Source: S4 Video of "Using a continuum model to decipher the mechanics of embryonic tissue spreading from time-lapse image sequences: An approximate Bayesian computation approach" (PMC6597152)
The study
The authors cut animal cap ectoderm from Xenopus laevis gastrulae, culture explants of different sizes on fibronectin, film them from above, and fit a 2D continuum mechanical model to the edge positions and internal deformations.

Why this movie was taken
It tests the model on Test Explant C (initial area 1.26 mm²), which was not used for fitting. The simulation uses the best-fit parameters of another explant, #14 (1.12 mm²). Left: brightfield stereoscope image of the pigmented epithelial surface; light yellow dots are the experimental edge, the dark red curve the simulated edge. Right: colour map of the absolute difference between experimental and computed density ratios (each time point versus 25 min later); pale is small, dark is large. Edge error (D) and density ratio error (P) are printed below. Images every 5 min; clock runs 0 to 570 min. Scale bar 500 µm.

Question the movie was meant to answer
How do the simulated edge and density changes compare with those of the real explant over time, and where do they differ?

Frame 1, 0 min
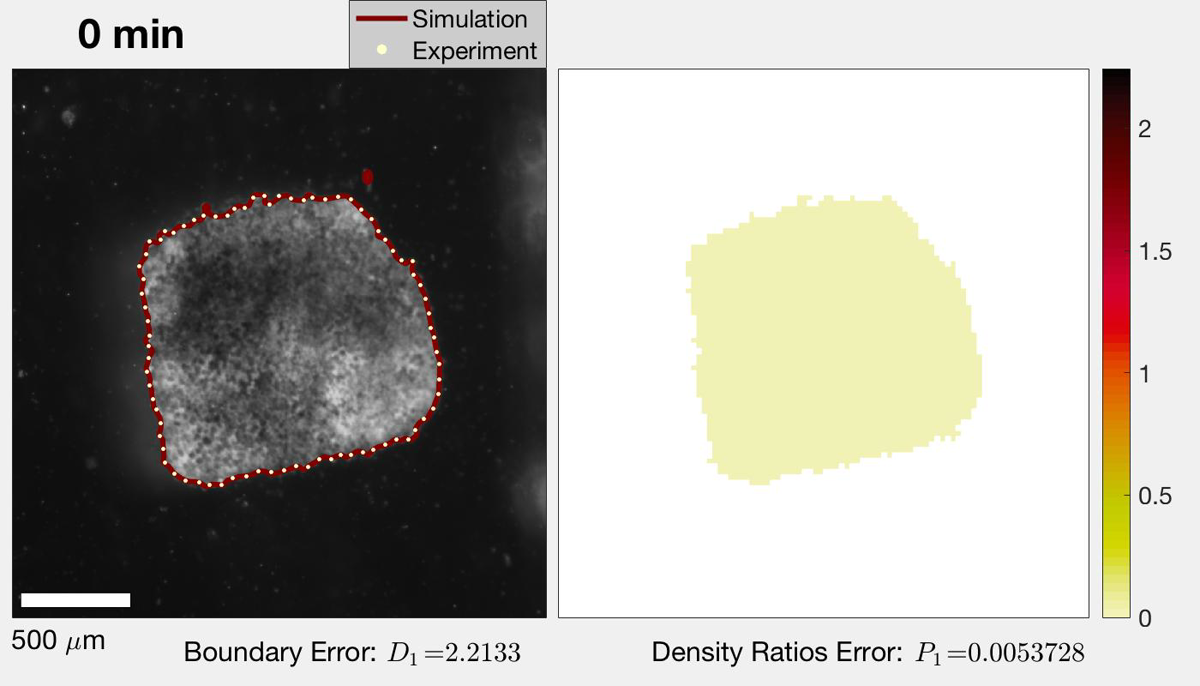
The animal cap ectoderm is a few-cell-thick sheet that, in the gastrula, thins and expands by epiboly to cover the embryo. Its superficial epithelium is a tightly joined monolayer that carries the pigment giving the mottled texture here. It lies over two to four tiers of looser deep cells at the onset of epiboly (PMC4865533). These deep cells, not visible from above, bind fibronectin through integrins. In such explants, cells at the free margin put out lamellipodia and pull outward, while cell-cell adhesion passes that tension inward and substrate adhesion resists sliding. The continuum model reduces this to edge force, tissue elasticity and drag. The test is whether values fitted to a slightly smaller explant predict how this one spreads and where its cell density changes.

At 0 min the tissue is still compact, about 1.3-1.4 mm across, and keeps the corners and fairly straight sides that probably come from the cut. No broad, thin margin has spread onto the fibronectin. Patches of dark and pale surface probably reflect uneven pigment, and perhaps surface relief, so brightness is not a direct measure of cell density.

The simulated edge lies on the real one because the simulation starts from this outline, so the match is not yet a prediction. The printed edge error is nevertheless 2.21, probably because stray bits of outline enclose debris off the upper side, so it is not a true baseline. The density map is uniformly pale, leaving no regional mismatch to explain.

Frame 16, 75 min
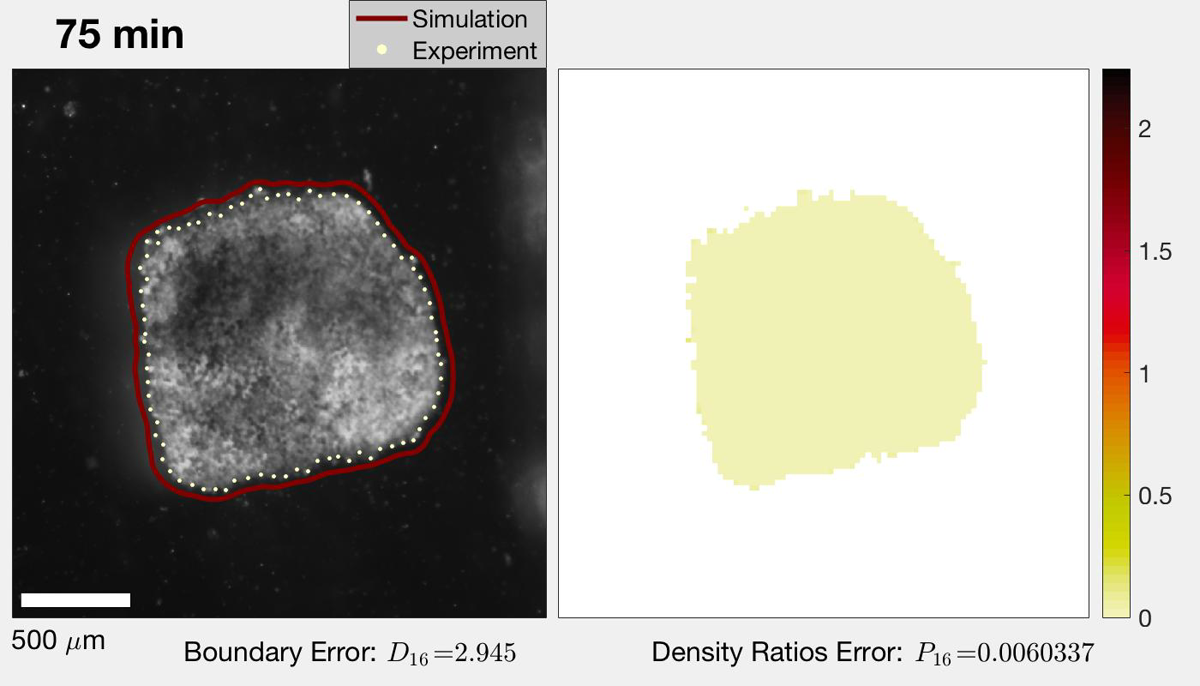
The explant's margin is nearly still, but its surface is already stretching inside that outline. The pigment pattern moves outward from the centre by about 20 µm over much of the sheet, and the central region grows about 13% in area in 75 min while the whole outline gains only about 3%, mostly in the first 25 min. The outermost band must therefore be narrowing in projection. Flattening of a domed sheet, expansion of the superficial cells, or a rim that contracts, thickens or rolls under could all produce this. Deep cells may also still be building integrin adhesions and lamellipodia; neither is visible here.

The simulated tissue expands from the start because its edge pulls without any such delay, gaining fastest in the first 10 min. It now leads by about 50-60 µm nearly all around, and edge error has climbed steadily from 0.82 at 5 min to 2.95.

The density map stays pale, apart from brief specks at the rim. One reason may be that the interior of the real sheet does stretch over each 25 min, by about 4% in area, even though its edge does not follow. The overall density error is not flat, though: it rises from 0.0036 at 5 min to 0.0060, in step with the edge gap.

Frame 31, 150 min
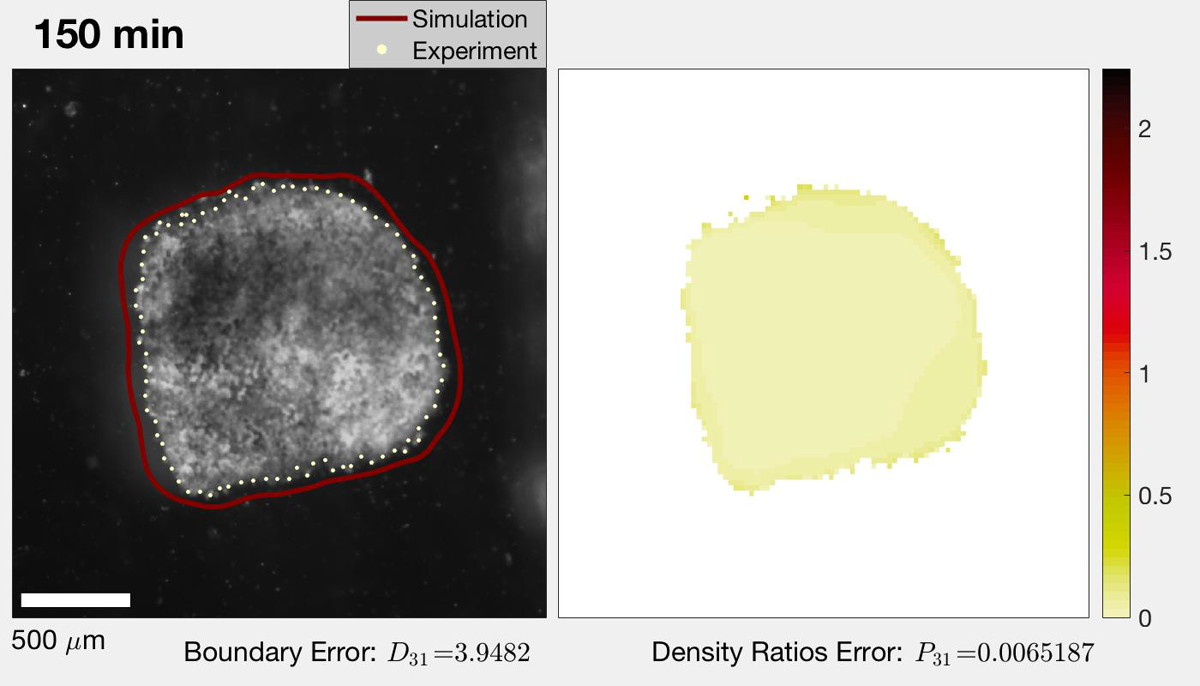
The explant's edge is just beginning to spread. Until about 110 min its margin barely moves, then the upper side bows outward, by roughly 35 µm by 150 min, with smaller advances elsewhere. The corner between the upper side and the upper right flank stays put, so that contour rounds. The stretching inside the sheet now shifts outward: the central pigment still expands by about 4.5% in area per 25 min until 100 min, but slows to about 2% by 125-150 min, while the outer part of the sheet quickens to about 3%. This fits margin cells that have matured their fibronectin adhesions enough to pull, though fading rim contraction would look similar.

Edge error climbs to 3.92 by 125 min, peaks at 4.00 at 135 min and is 3.95 now: the tissue is roughly keeping pace with the simulated edge without recovering its lost start. The simulation still leads all around, most at that lagging corner.

Overall density error peaks at 0.0066 at 125 min, close to the edge-error peak, so this number too registers the late start. A faint band of density mismatch now lines the upper, right and lower rim. The map gives no sign, but compares with 25 min later, so the real margin may be about to thin faster than predicted.

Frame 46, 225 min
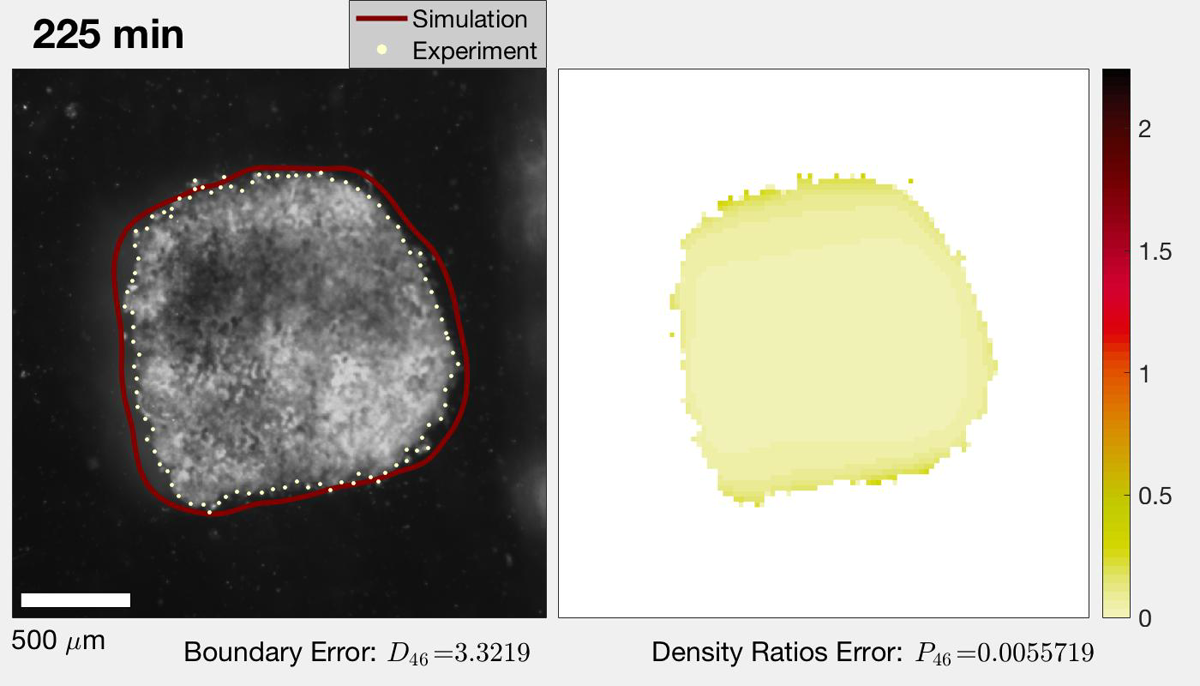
The explant is now spreading on most sides, faster than the model predicts. Since 150 min its lower side has advanced roughly 55 µm, its top nearly 50, part of the upper left up to about 80, and its left and right margins about 40, against about 35 µm for the simulated edge. Its upper right flank gained only about 25 µm, so that contour is straightening. Margin cells there may have weaker traction, but protrusions are not resolved.

Edge error falls from 3.95 to 3.32, mostly between 160 and 190 min. The gap nearly closes along parts of the upper left and lower sides but stays about 65-80 µm at the left, the lower left corner, the right margin and its upper flank. The real tissue is making up its late start, probably because adhesions have matured, a step the model's edge force lacks.

The central pigment hardly moves, growing only about 4% in area in 75 min, while pigment near the rim travels about 25-30 µm and the whole outline gains about 14% in area. Stretch is therefore concentrated peripherally. Density mismatch likewise strengthens along the upper and lower rims, though its overall value falls to 0.0056, alongside the edge error. Faster rim thinning fits this, but the unsigned map cannot confirm it.

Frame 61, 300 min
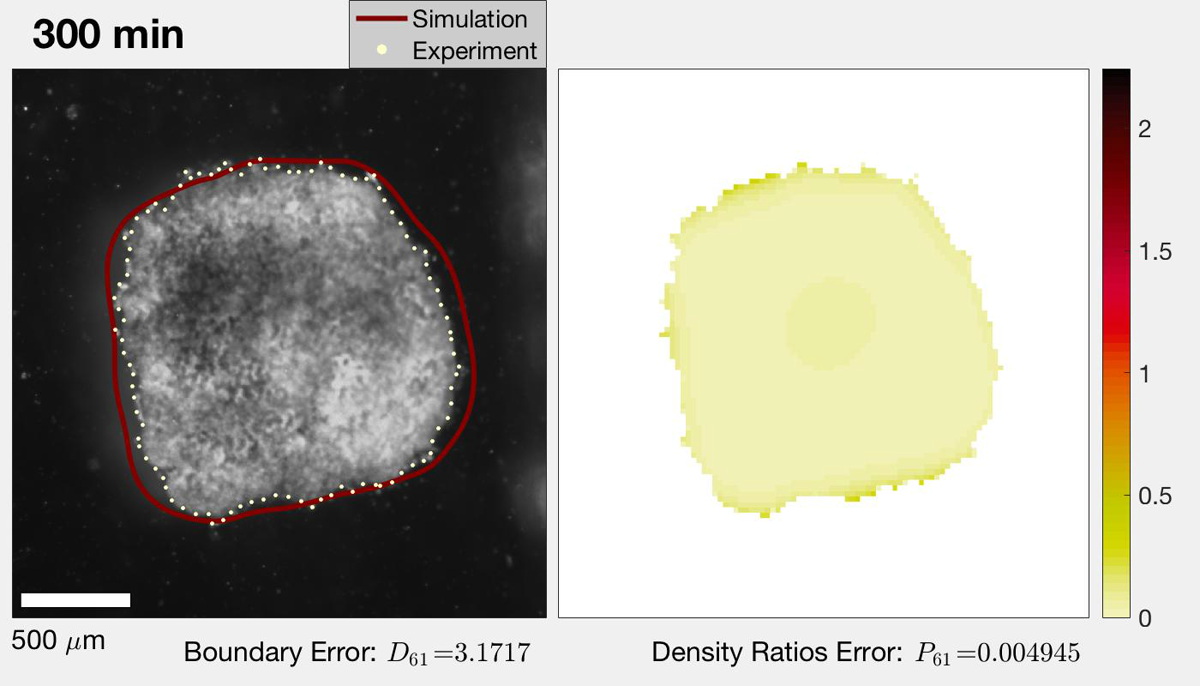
The explant keeps spreading, but unevenly. Its left side, top, lower left corner and lower side advance roughly 40-55 µm, while the rightmost margin, which moved earlier, slows to under 20 µm and the upper right flank gains about 25. The simulated edge gains about 35 µm on every side, so its lead shrinks along the left and lower sides but widens at the right. Cells probably differ around the rim in traction or adhesion, whereas the model applies one edge rule everywhere. At one stretch of the upper left the traced edge passes the curve from about 275 min, by roughly 20 µm on average and 50 at most. Part of this comes from a pale clump lying just ahead of the margin, probably shed cells or a few leading ones, that the trace now includes.

Edge error dips from 3.32 to 3.16 by 260 min, then holds near 3.2. The tissue's overall catch-up has slowed rather than stopped: it still gains area slightly faster than the simulation, while the lag grows on the right.

Density error falls to 0.0049, and the rim mismatch fades along the lower right but persists at the upper left. The central pigment is still growing slowly, about 4% in area over 75 min. A faint central disc of mismatch appears at 300 min. Its smooth outline suggests that a smooth density field has crossed one step of the colour scale, not a cell-scale event.

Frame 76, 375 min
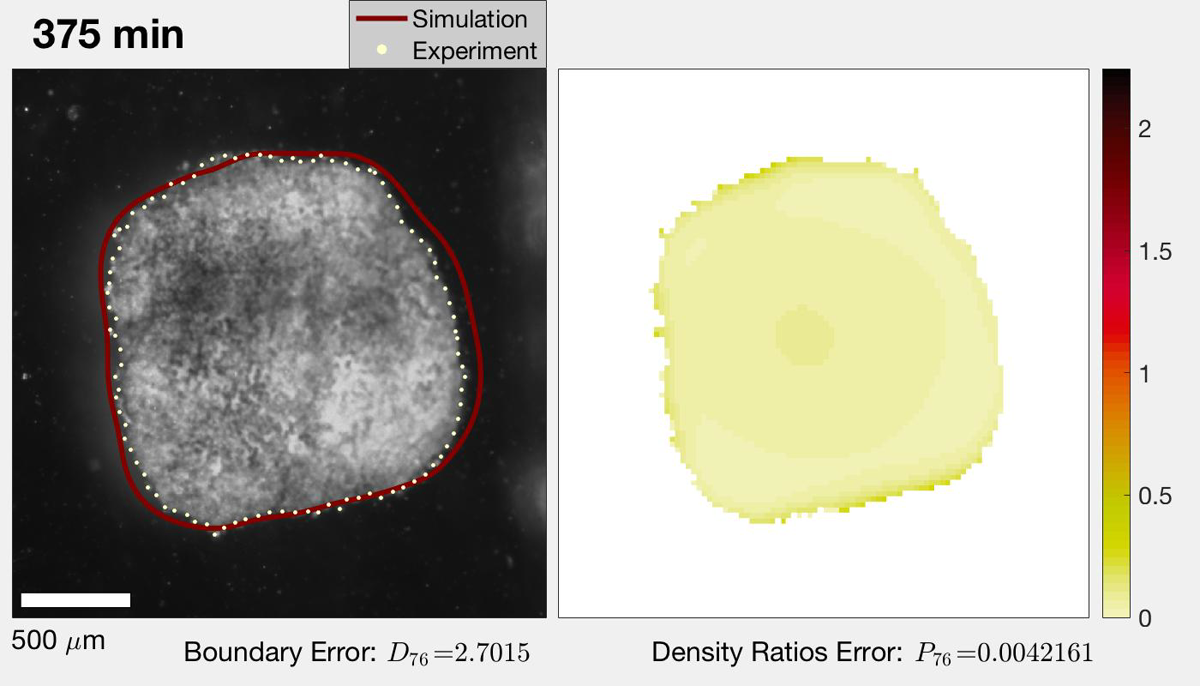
The explant spreads with renewed speed, and the middle of the sheet joins in. Central pigment growth rises from under 2% in area per 25 min before 325 min to about 5-6% by 350-375 min, while the outline grows about 4% per 25 min. Stretch is no longer confined to the periphery; it may have passed inward through cell junctions, or deep cells there may be intercalating or flattening, which cannot be seen.

Edge error holds near 3.15-3.2 until about 325 min, then falls steadily to 2.70. The tissue gains most along its lower side, where the shallow notch advances roughly 70 µm and straightens, and at the lower left flank, roughly 60 µm. Cells at the notch probably pull outward themselves while junctions to neighbours on either side help draw them forward; separate contributions cannot be seen. The real edge now nearly meets the simulated one along the top and lower side, but still trails by about 40-60 µm at the left and lower left. The right margin and upper right flank advance about 30 µm, no faster than the simulation, and lag by almost 90 µm, so uneven traction or adhesion remains likely.

Density error falls to 0.0042 overall, although the slight central mismatch spreads through most of the interior and a second faint step appears by 375 min. The unsigned map cannot give its direction, but the faster pigment spreading suggests that the real interior is stretching more than predicted.

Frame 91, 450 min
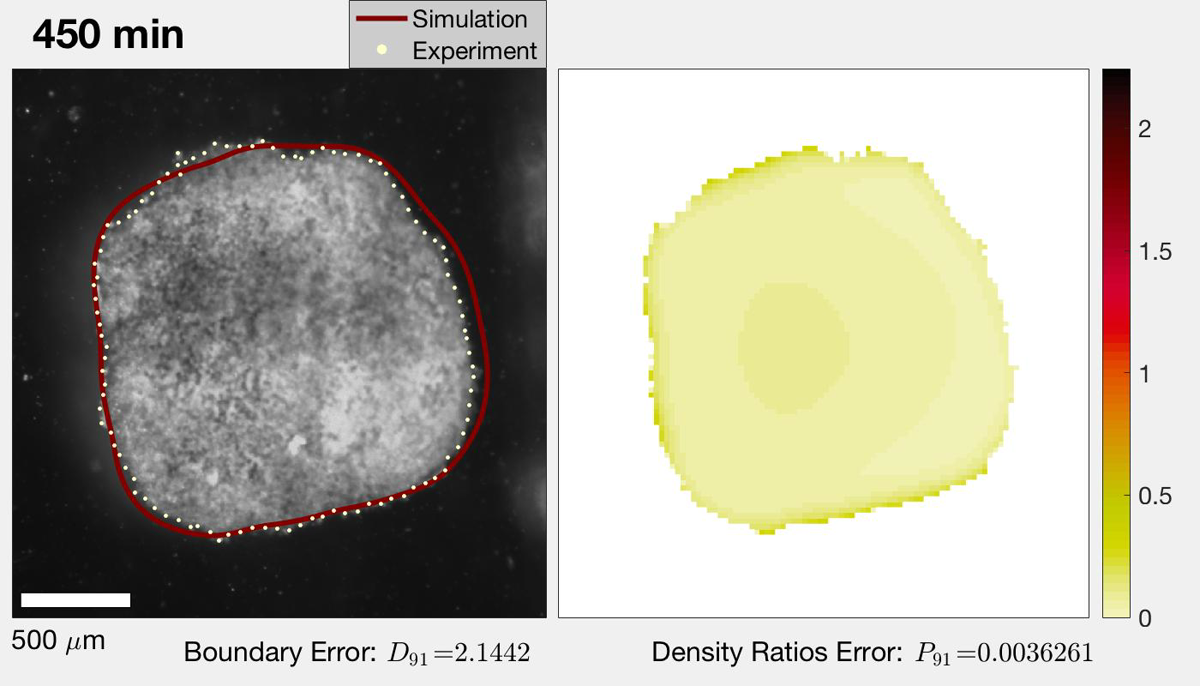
The explant is now spreading on every side, and slightly faster than the simulation. Its left margin and lower left flank advance roughly 60-70 µm and the right margin and upper right flank, laggards until now, about 45-50 µm, against about 35 µm for the simulated edge. Edge error therefore falls steadily from 2.70 to 2.14. Cells at the slow flanks have probably strengthened their traction, so part of the earlier unevenness looks like delay rather than fixed weakness, although these flanks still trail by about 70-75 µm.

At the upper left, the tissue edge stays ahead of the curve, by about 40 µm on average, and becomes ragged as the pale clump there joins the margin. A few margin cells or small groups may be pulling ahead, but adherent shed cells could also distort the traced edge.

The interior is the most active part of the sheet. Central pigment spreads by about 19% in area in 75 min, against about 12% for the whole outline and 7-8% for the simulated one, and the dark patch softens as it stretches. Density error falls to 0.0036 overall, yet mismatch strengthens along the left rim, and the faint central disc grows to about 550 µm across after 400 min. That disc probably marks real tissue thinning faster than predicted, a difference the improving edge fit hides.

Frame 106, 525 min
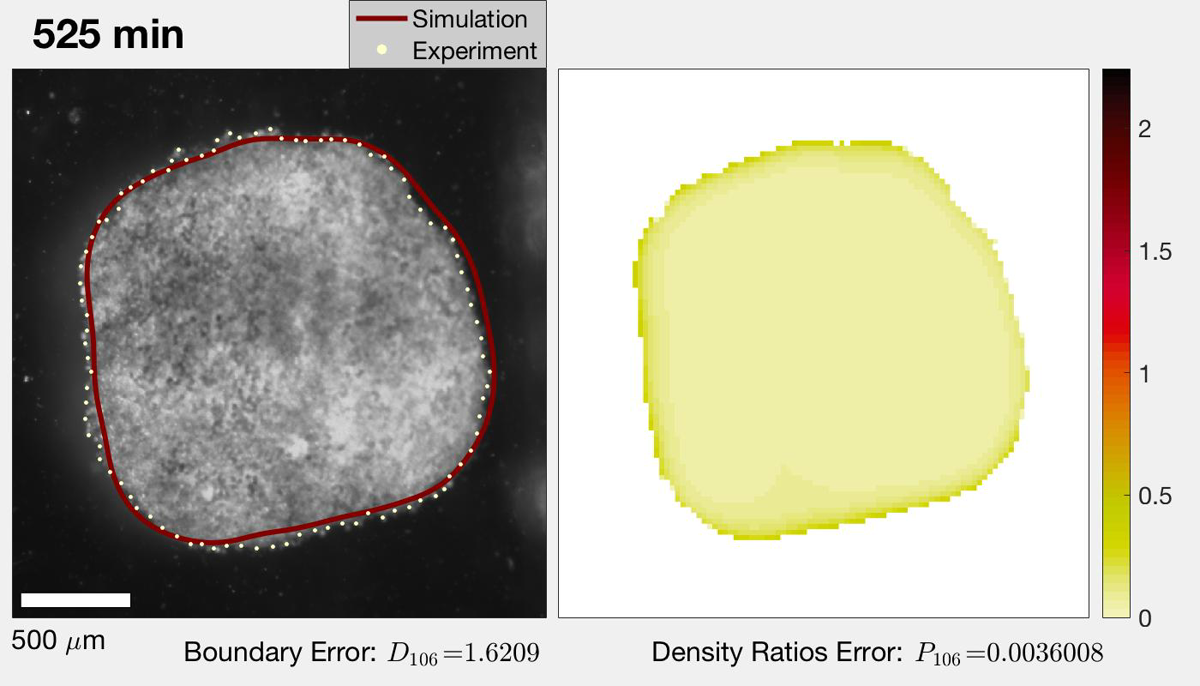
The explant is spreading on all sides and now outpaces the simulation nearly everywhere. Its left, right and lower margins advance roughly 60-75 µm and its top about 60 µm, against about 30-38 µm for the simulated edge. The tissue now overtakes the curve along much of the left, lower and upper sides, while the right margin and upper right flank still trail by about 45-50 µm. The two enclosed areas are now nearly equal. Edge error falls to 1.62, but more slowly after about 500 min, as new overshoot offsets the shrinking lag.

The outline grows by about 14% in area, a proportional rate only slightly higher than in the preceding hours, so part of the faster edge follows from a larger sheet stretching throughout. The tissue may also still be gaining traction or yielding more easily, for instance if deep cells intercalate as in epiboly; neither is visible. Central pigment patches keep their arrangement but lose contrast as they spread by about 17% in area, slowing after 500 min.

Density error bottoms near 0.0035 at 485 min, then edges up to 0.0036 as mismatch strengthens around the rim, especially at the left and lower margins. The central disc fades by 470 min, leaving faint, nearly uniform interior mismatch.

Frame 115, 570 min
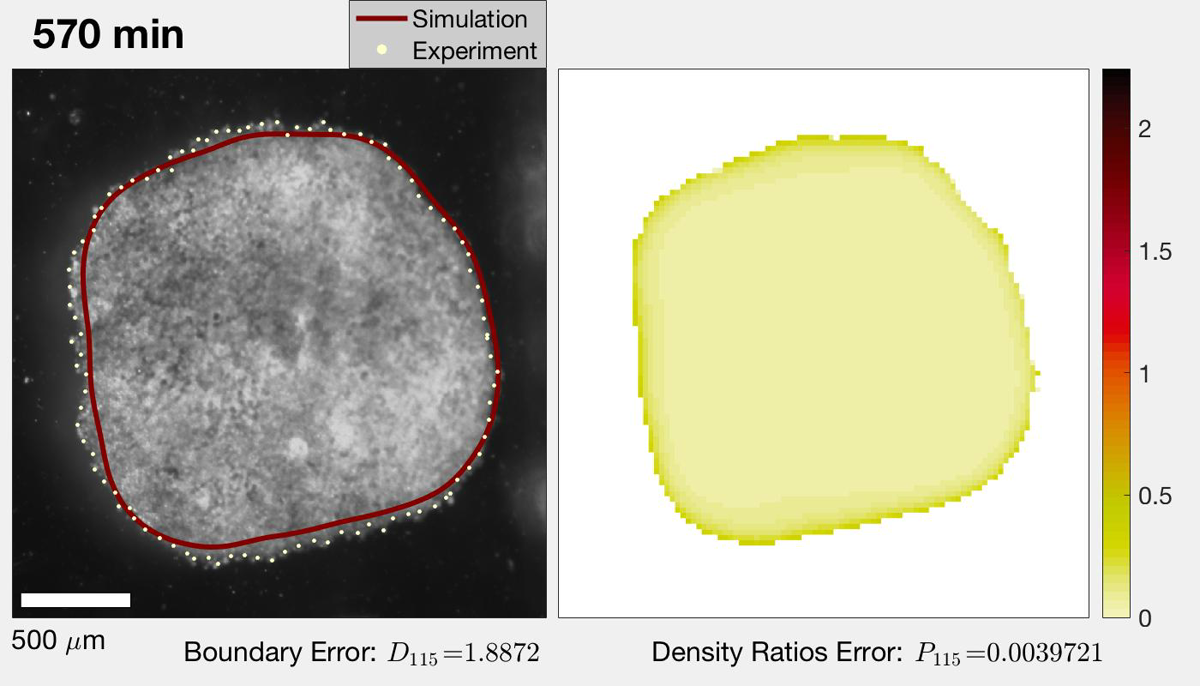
The explant keeps spreading and has now moved from lagging the prediction to exceeding it. In 45 min its left and lower margins advance roughly 40-50 µm and its top, right margin and upper right flank about 35, against about 20 µm for the simulated edge. The lag on the right shrinks to about 30 µm while overshoot grows to about 50-60 µm at the left and lower margins, so the tissue now covers slightly more area than the simulation. Edge error bottoms at 1.61 at 530 min, then rises to 1.89.

The tissue has widened from about 1.4 to 2 mm. The model captures its overall form but not its slow start and later speed, probably because traction, stiffness or adhesion changes with time while its parameters stay fixed.

Stretch is again stronger toward the periphery: central pigment now spreads more slowly than the outer part of the sheet. Density error rises to 0.0040, with mismatch concentrated around the rim and the interior uniformly low. A faint pale streak in the central dark patch brightens and sharpens through this interval. Pigmented cells may have parted or a paler cell emerged, but neither is resolved.

